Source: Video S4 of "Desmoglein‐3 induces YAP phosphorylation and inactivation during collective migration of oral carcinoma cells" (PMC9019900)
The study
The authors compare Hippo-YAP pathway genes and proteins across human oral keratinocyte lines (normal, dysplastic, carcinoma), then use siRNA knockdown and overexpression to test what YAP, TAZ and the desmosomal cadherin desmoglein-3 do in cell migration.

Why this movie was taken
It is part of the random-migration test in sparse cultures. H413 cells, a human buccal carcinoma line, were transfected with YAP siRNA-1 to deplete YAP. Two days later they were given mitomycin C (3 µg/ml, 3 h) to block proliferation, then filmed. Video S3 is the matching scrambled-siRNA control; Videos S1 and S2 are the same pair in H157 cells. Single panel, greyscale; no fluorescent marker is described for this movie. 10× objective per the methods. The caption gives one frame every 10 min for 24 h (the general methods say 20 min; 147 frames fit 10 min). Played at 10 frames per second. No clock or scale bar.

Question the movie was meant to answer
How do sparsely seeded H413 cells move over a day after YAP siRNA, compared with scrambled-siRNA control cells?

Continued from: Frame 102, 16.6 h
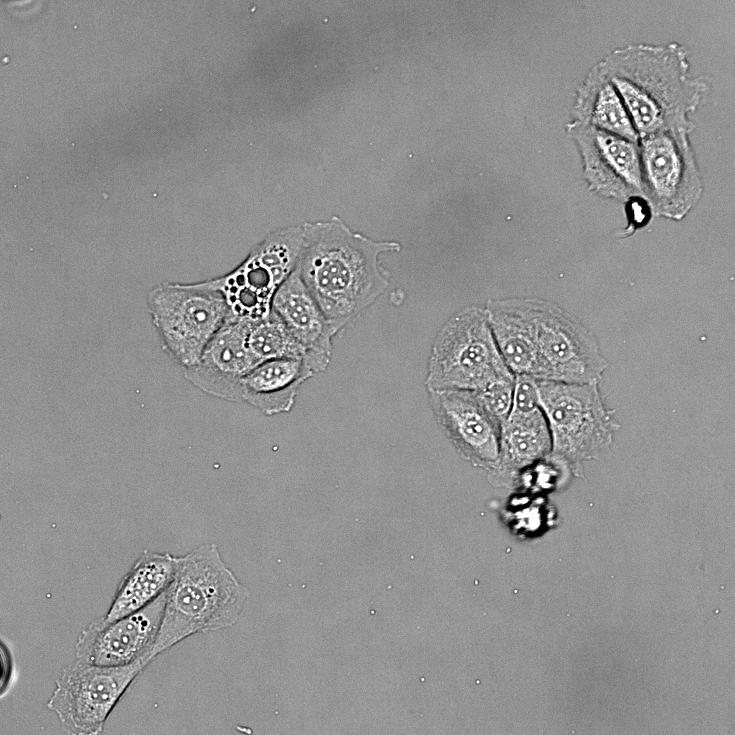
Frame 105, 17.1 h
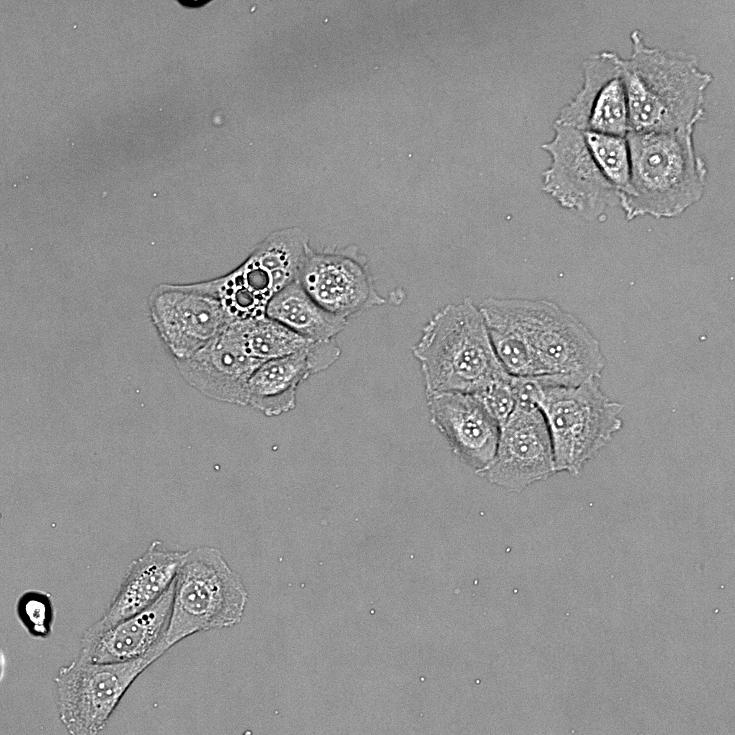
The islands swap protrusion for contraction cell by cell, over tens of minutes, without separating. In the largest island the single-droplet cell collapses its lamella step by step, rounding up around its nucleus and leaving one thin process by 17.1 h. Contraction probably beats its edge adhesions again. The inner neighbour broadens beside it, and the refractile lens-shaped cell flattens by 17.1 h, with a lamella spreading at the adjacent free edge.

The upper-right cells spread outward on several sides at once while their bodies stay put. Their borders straighten into a cross with four cells meeting near one point, and the left-hand bodies narrow, consistent with opposing tractions loading those junctions.

The round island's turning nearly stalls: its nuclei hold position as the upper-left rim grows ruffles and the border between the hub cells shortens. The lowest cell is intact where the clumps sat, confirming floating material. In the lower-left island, the lowest cell trims its outer edge, with little nuclear travel.

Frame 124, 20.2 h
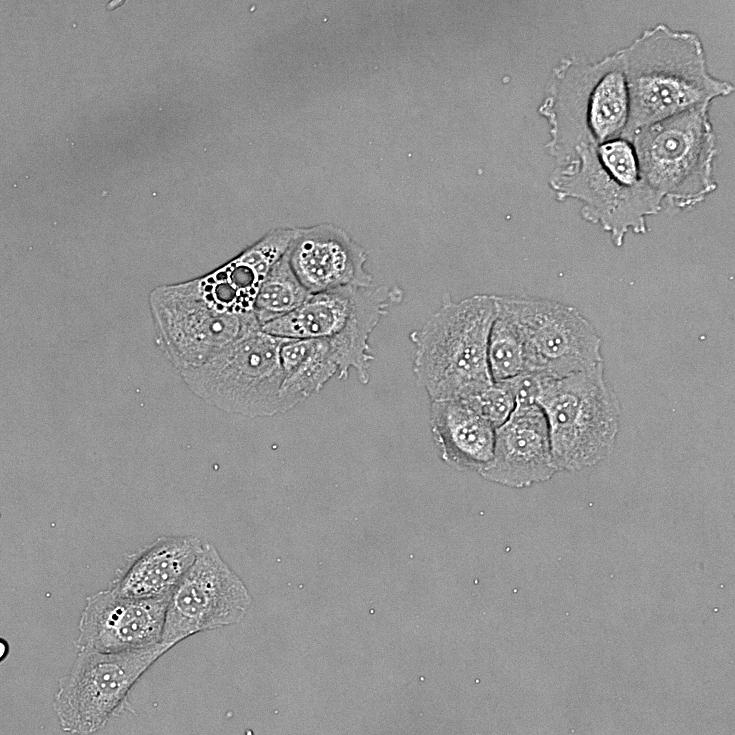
The largest island now circulates while staying joined. Its droplet-speckled inner cell lengthens and slides past the lens-shaped cell to the free edge, spreading a fringed lamella by 20.2 h. The lower cells follow in that direction, while the single-droplet, inner-neighbour and vacuolated cells shift the opposite way along the other side. Such circulation needs junctions that slip or are rebuilt under traction, with little net travel. The single-droplet cell respreads by 17.6 h, then trims its lamella, so its contraction was reversible.

The upper-right island widens its skirt through repeated protrusion and retraction. Between 19.7 and 20.2 h its lower-left cell body shrinks into a refractile wedge as the surrounding lamella grows. Actomyosin contraction around the nucleus is likely; early rounding or stress is possible, with no division visible.

The round island's turning stays stalled, and its right-hand cell loses its spiky edge. In the lower-left island, the upper cell rounds up somewhat and the droplet-bearing cell spreads sideways; the former leader's nucleus edges back.

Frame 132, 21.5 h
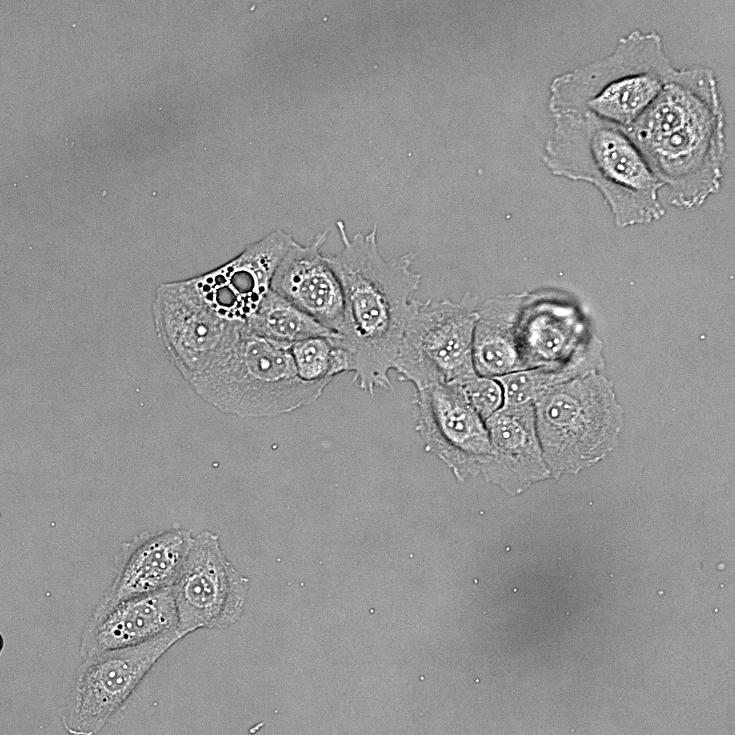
Two islands have met, and a cell is now moving its body into the join, not just its edge. In the largest island, the droplet-speckled cell reaches toward the round island, whose facing edge also protrudes. Their spikes meet around 20.9–21.0 h and a lamellar bridge fills in by 21.4 h. The cell's nucleus advances more than its own length as the single-droplet cell moves inward behind it. Neither edge recoils yet, but contact alone does not prove that cadherin junctions have formed.

In the upper-right island, the sharp border between the two right-hand cells disappears between 20.4 and 20.7 h, and their nuclei then draw together to half their former spacing, abutting inside one outline with shared granular cytoplasm around both. Fusion is a strong possibility, and oral carcinoma cells do fuse spontaneously at low rates in co-culture with oral epithelial cells (PMC5822897). Close overlap could still hide the border. The lower-left wedge respreads, so its contraction was reversible.

The refractile ring on the round island appears within ten minutes over a previously flat cell, so it is probably floating material; rounding is not excluded. The lower-left island barely travels.

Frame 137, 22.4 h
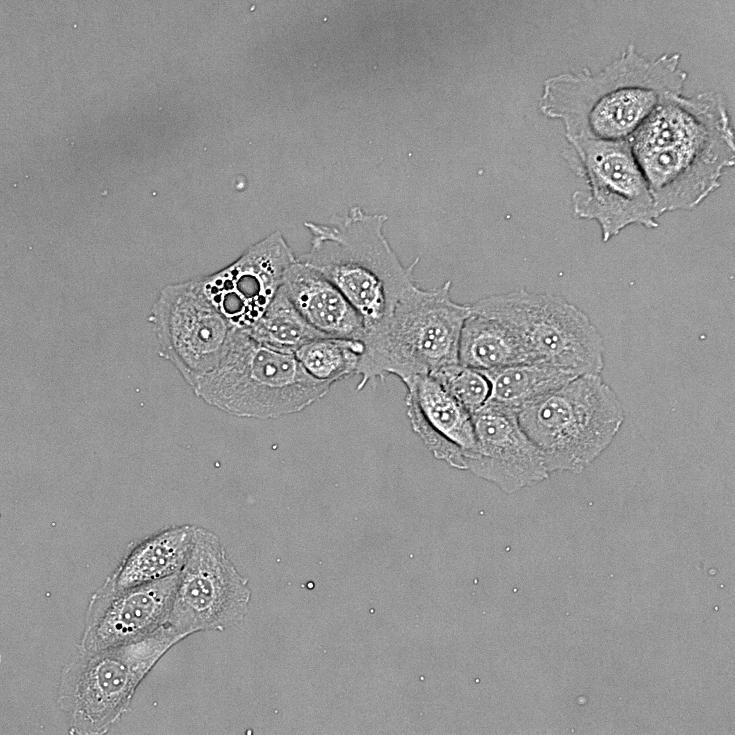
The join between the two islands is holding, but the cell that made it is changing direction. The droplet-speckled cell's nucleus slides back from the round island and toward the free edge, where a new lamella grows from 21.9 h. Contact may have suppressed protrusion on the joined side and redirected actin assembly to open substrate. The facing round-island cell's nucleus shifts into the join, and its cytoplasm probably now fills much of the bridge, although ownership of the overlapping lamellae is unclear. Continued attachment through this repolarisation supports, without proving, new cadherin junctions.

Tension stays local: the round island's lower-left cell narrows into a refractile spindle, while the upper-right island's lower-left body contracts around 21.9–22.0 h and partly respreads.

The refractile ring is gone by 21.7 h, confirming floating material. Beneath it lies the right-hand pair of nuclei, now more than twice as far apart as when their border faded and still with no clear border between them. The upper-right pair instead stays pressed together in one outline, so fusion remains likelier there. The lower-left island barely travels.

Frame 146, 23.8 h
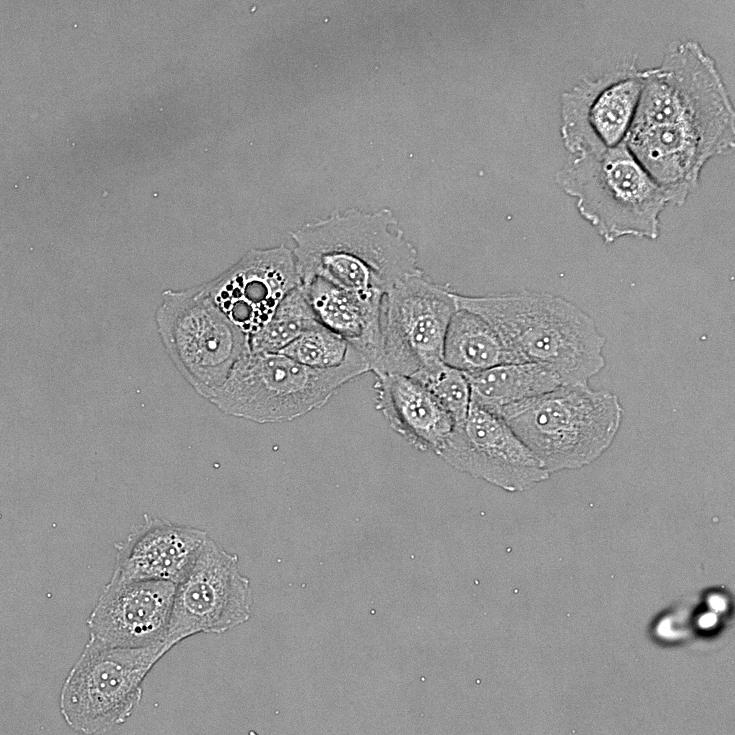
The join between the two islands has lasted and is being consolidated. The droplet-speckled cell spreads a broad lamella over the free substrate, its rim now running into the round island's facing cell, while its nucleus sits at the rear in a small refractile body. The single-droplet cell behind it contracts sharply by 23.0 h, partly respreads and lies closer to the join. Below, the lowest cell extends to meet the round island's spindle. Contact held through this much pulling makes cadherin junctions more likely, although a narrow curved edge shows beside the facing cell by 23.8 h.

In the round island, a faint border now curves around one of the widely spaced right-hand nuclei, so overlapping cells probably hid it and fusion looks less likely there. The upper-right pair narrows and rebroadens as one body around 22.8 h, consistent with fusion. Its lower-left neighbour is a spindle at 23.5–23.7 h and respreads within ten minutes, showing how quickly contraction reverses.

The lower-left cells flatten with little travel. Across the day, motility has mostly rearranged islands rather than dispersed them; attributing that to YAP loss needs the control.

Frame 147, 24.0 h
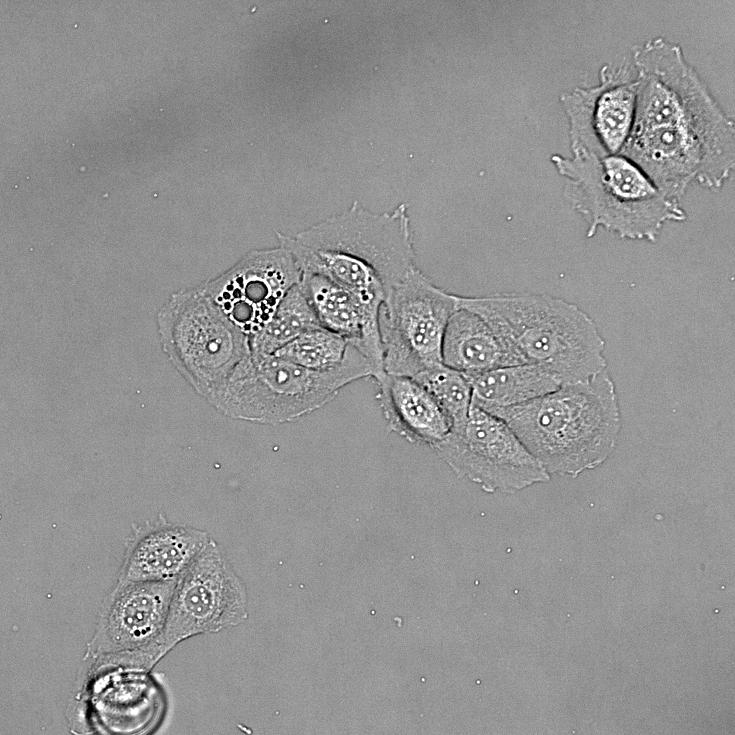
Contraction is gaining on spreading in several cells, but no island comes apart. In the upper-right island, the lower-left cell again draws its body into a refractile spindle, leaving a thin, spiky skirt pinned at its corners. Having respread only one frame earlier, it seems to be cycling rapidly, probably through pulses of actomyosin tension around the nucleus while the outer adhesions hold. Its upper neighbour narrows slightly, and the paired nuclei remain in one outline.

At the join, the droplet-speckled cell's lamella pulls into concave arcs between pointed anchors, and the round island's spindle brightens and narrows. The curved edge beside the facing cell, a thin slit ten minutes earlier, bows wider and lengthens; it may be an overlapping lamella retracting or a small gap opening, so junction strength remains uncertain there, although contact persists on either side.

The bright rings over the former leader appear within one frame and resemble earlier floating material. The cell beneath is hidden, but its lamella remains at the side; sudden rounding cannot be excluded.

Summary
These carcinoma cells move by coupling protrusion and contraction at free edges to neighbours held by cell-cell contacts, and over the day they mostly rearrange islands rather than scatter. Four islands are present at 0.0 h. Edge lamellae repeatedly advance and collapse, and bodies round up and respread, probably through shifting actin assembly, adhesion and myosin tension. One cell rounds up and disappears from the largest island just after 2.1 h, probably by detaching; the refractile body beside it flattens by 4.3 h, leaving two small neighbouring cells. In the lower-left island, a leader draws its neighbours into a chain by 4.3 h, then stalls and loses its lead by 8.1 h. The upper-right four cells pivot about 55° one way (2.8–4.3 h), then about a quarter-turn back (5.8–9.9 h). The round island begins turning on its left side around 10 h, turns as a group to 16.6 h, always unevenly, and stalls by 17.1 h. The largest island circulates internally around 20.2 h. It meets the round island at about 20.9–21.4 h, and the join persists at 24.0 h despite strong pulling, so three groups remain. Cadherin junctions probably sustain this cohesion, but no junction protein is labelled.

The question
This movie answers partly. After YAP siRNA, sparsely seeded H413 cells remain motile but collective: they ruffle, rearrange, turn and merge, with little net island travel. Comparing 0.0, 11.5 and 20.2 h shows internal rearrangement near the starting positions; 4.3 h shows the clearest directed movement, and 24.0 h the merger. No cell is seen crawling away alone; the one lost rounded first. The scrambled-siRNA control (Video S3) looks looser: cells are strung together by long thin processes, and one cell pulls off its last fibre at about 7.2 h, survives alone and touches a neighbour again only at about 22 h. That contrast would fit tighter cohesion after YAP loss, but it compares one field with one field and the starting arrangements differ, so neither a cohesion effect nor a speed difference can be concluded without tracking many fields. Knockdown is not visible here, and mitomycin C could itself affect spreading. Only about two dozen cells are shown.

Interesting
1. Two upper-right cells lose their sharp border between 20.4 and 20.7 h, and their nuclei close to half their spacing and stay in one outline to 24.0 h. This could be fusion, which oral carcinoma cells can undergo spontaneously in co-culture with oral epithelial cells (PMC5822897), or overlap hiding the border. The round island gives a caution: two right-hand cells lost their border by 9.5 h, yet their nuclei later spread apart and a faint border is seen by 23.8 h. Confidence in fusion is moderate for the upper-right pair and low for the round-island pair. Mixing differently labelled cells, with a membrane marker and confocal imaging, would test for shared cytoplasm.

2. Small islands turn as groups: the four upper-right cells reverse direction, and the round island circles its hub. Neighbours may align their polarity through junctions; unconfined T84 epithelial clusters also rotate (PMC9943890). Confidence is high for turning, low for mechanism. Nuclear tracking in control and YAP-depleted islands, with E-cadherin or desmoglein-3 perturbation and traction-force imaging, would test this.

3. The upper-right island's lower-left cell repeatedly contracts its body while its skirt stays anchored (20.2, 22.0, 23.5–23.7 and 24.0 h), respreading within ten minutes at 23.8 h. This suggests perinuclear actomyosin pulses outpacing adhesion release. Confidence is high for reversible contraction, moderate for mechanism. Live myosin and paxillin reporters, faster imaging and ROCK inhibition would test it; omitting mitomycin C would check for drug stress.

